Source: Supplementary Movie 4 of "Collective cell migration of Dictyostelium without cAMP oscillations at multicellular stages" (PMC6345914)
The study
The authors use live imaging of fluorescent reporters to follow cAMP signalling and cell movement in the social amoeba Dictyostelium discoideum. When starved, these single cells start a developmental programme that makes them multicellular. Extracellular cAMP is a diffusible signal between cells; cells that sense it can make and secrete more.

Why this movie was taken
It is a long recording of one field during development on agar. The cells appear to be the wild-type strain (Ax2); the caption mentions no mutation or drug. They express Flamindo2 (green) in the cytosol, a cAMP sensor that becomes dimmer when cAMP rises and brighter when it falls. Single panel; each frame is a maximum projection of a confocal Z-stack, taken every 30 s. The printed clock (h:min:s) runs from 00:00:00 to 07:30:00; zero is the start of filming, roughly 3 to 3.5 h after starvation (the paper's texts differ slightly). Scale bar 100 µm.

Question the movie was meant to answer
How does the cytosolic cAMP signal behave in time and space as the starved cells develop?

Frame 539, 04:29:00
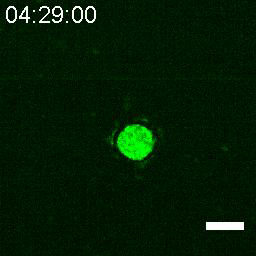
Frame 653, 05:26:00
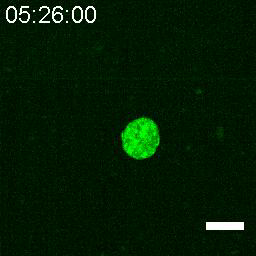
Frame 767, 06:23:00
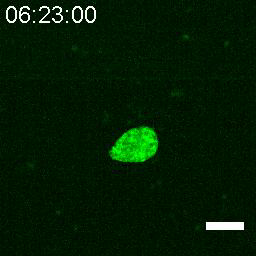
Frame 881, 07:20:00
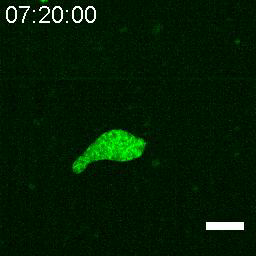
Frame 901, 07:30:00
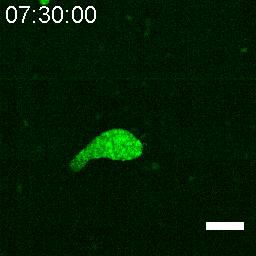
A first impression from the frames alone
Oscillation ends before symmetry breaking, so the tip emerges with no detectable cAMP wave. Seen: whole-mound dips occur near 05:27 and 05:33 and weakly near 05:42, with no rhythm afterwards. The outline stays nearly round until 05:45, lengthens from about 05:54 and has a nipple-like end by 06:23. Inference: the order suggests that periodic signalling is not needed to push out the tip, or that its loss permits it. Both could instead follow from differentiation. Slugs have been reported with cAMP waves by FRET (PMC6478855), so the conflict deserves attention.

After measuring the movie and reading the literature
CAMP pulses fade as the mound elongates
In this one slime-mould mound the strong chemical pulses collapse just as the outline starts to change, and faint pulses in the same rhythm go on for nearly 20 minutes while it begins to lengthen, so the film does not show pulsing ending before the mound chooses its direction.

What the claim needs and lacks comes first. To say that pulsing ends before symmetry breaks, and is therefore unneeded or must stop, one needs many mounds, depth data and blocked or imposed pulses. None is available in this window: there are two wild-type mounds, both as flat projections.

In the one mound of Movie 4, loss of pulsing is real. It brightens and dims every 5-6 minutes by 9-10% until 332-333 min, then falls to about 3% by the next cycle. Background, sharpness and noise do not change then. After about 366 min I detect no rhythm, with a floor of roughly 1%.

The order is not as described. Dips at 337, 342, 346 and 351 min, about 1-3% deep, are present in unfiltered data and continue the earlier beat. Filter ringing cannot make them: with noise substituted after 334 min, filtered rms reaches 0.0087 at most (99%) against 0.0179 seen. This is the result the reader named as refuting. It has limits: a central disc gives weaker support, and an acaA-null body that cannot relay cAMP reaches 1.2% rms while elongating. Meanwhile the long axis swings at 335-338 min and is near its lasting direction by 341 min at all five thresholds; aspect ratio leaves its plateau for good at 341 or 349-350 min. So early elongation overlaps the faint pulses in this mound, while the visible nipple at 06:23 comes later than any.

Movie 9, one mound, gives near coincidence. Clear dips last to 184-190 min and the outline breaks at 190-197 min depending on threshold. It shows neither overlap nor a long silent gap.

Depth matters. Late mounds rise as a finger before falling over, and this mound's projected area falls 17-23% at 320-339 min. Vertical symmetry may have broken while pulses were strong; that is inference.

The source paper plots this movie in Fig. 2b and says oscillations weaken and vanish through elongation and tip formation, simultaneous with the tip in Fig. 6. Its mutants say more than order can: gbfA-null mounds make no tip and keep pulsing; acaA-null clumps elongate without pulses. Supplementary Figs 4 and 6 add single cells. A calcium study reports the same timing. The conflict with FRET-detected slug waves is known, and this movie cannot settle it.

Verdict: loss confirmed, clean order not confirmed, already in the source paper. The sharp collapse with shrinkage is a weak lead, 1 mound of 2.

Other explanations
1. Pulses end before symmetry breaking and permit it (about 10%). For: strong dips end at 332-333 min, nipple at 06:23; Movie 9 timing allows a short gap. Against: faint dips to 351 min, axis set by 341 min. Permission is untested.
2. Symmetry broke earlier, vertically, hidden by projection (about 50% as a contributor). For: area falls 17-23% at 320-339 min; late mounds rise as a finger that falls over (PMC9300675); tight-mound waves run from the top (text; Fig. 1d). Against: untestable without Z data.
3. Weak waves persist below the floor (about 35%). For: floor about 1%; FRET sensor sees slug waves (PMC6478855); authors admit a detection limit. Against: Flamindo2 still responds in slugs.
4. Optical or display artefact of the collapse (about 5%). Background, sharpness and noise show no step; the disc without saturated pixels collapses equally.
5. Tail is shape or movement noise (about 20%). For: the acaA-null body, without relay, reaches 1.2% band rms while elongating, against 1.8% in the tail. Against: phase continuity, regional coherence, ringing control.

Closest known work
PMC6345914 (opened, source): same movie, same loss; says wave loss and tip formation are simultaneous, which agrees with my timing. PMC9300675 (passages read): calcium waves vanish 'when the late mound began elongation', and it cites cAMP waves disappearing during tip elongation; same timing, another reporter. PMC6478855 (passages read): FRET sensor shows cAMP waves in mounds and slugs; conflicts on persistence, slugs confined under oil, could not time signalling against sorting. PMC3488011 (abstract opening only): related only. What is left as new: exact minutes in one mound (collapse at 333-335, faint dips to 351, axis by 341), which adds detail and no new kind of result.

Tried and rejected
A 7-8 min rhythm after 405 min: broad peaks at 7.1 and 8.3 min with 17% of power each, autocorrelation about 0.3 at 8 min, in-band test not significant at 425-450 min; the body bends and the tip dims then, so not claimed. Locally phased waves that cancel in the mean: local minus global residual is flat at 0.7-0.9% after 345 min. First Movie 9 mask changed threshold at 190 min; its aspect-ratio jump was discarded and remeasured with three relative thresholds. My first wording that Movie 9 contradicts the reader's order was too strong: it resolves neither order. Movie 9 weak dips after 190 min are near noise and not used. Movie 8 body merges and splits, so it is only a noise floor; its elongating phase has up to 65% of the variance in the pulse band without relay, which lowers trust in small dips. Movie 3: stream rows carry 4-5 min power (1.5-2.5% SD), front 0.7-0.9%.

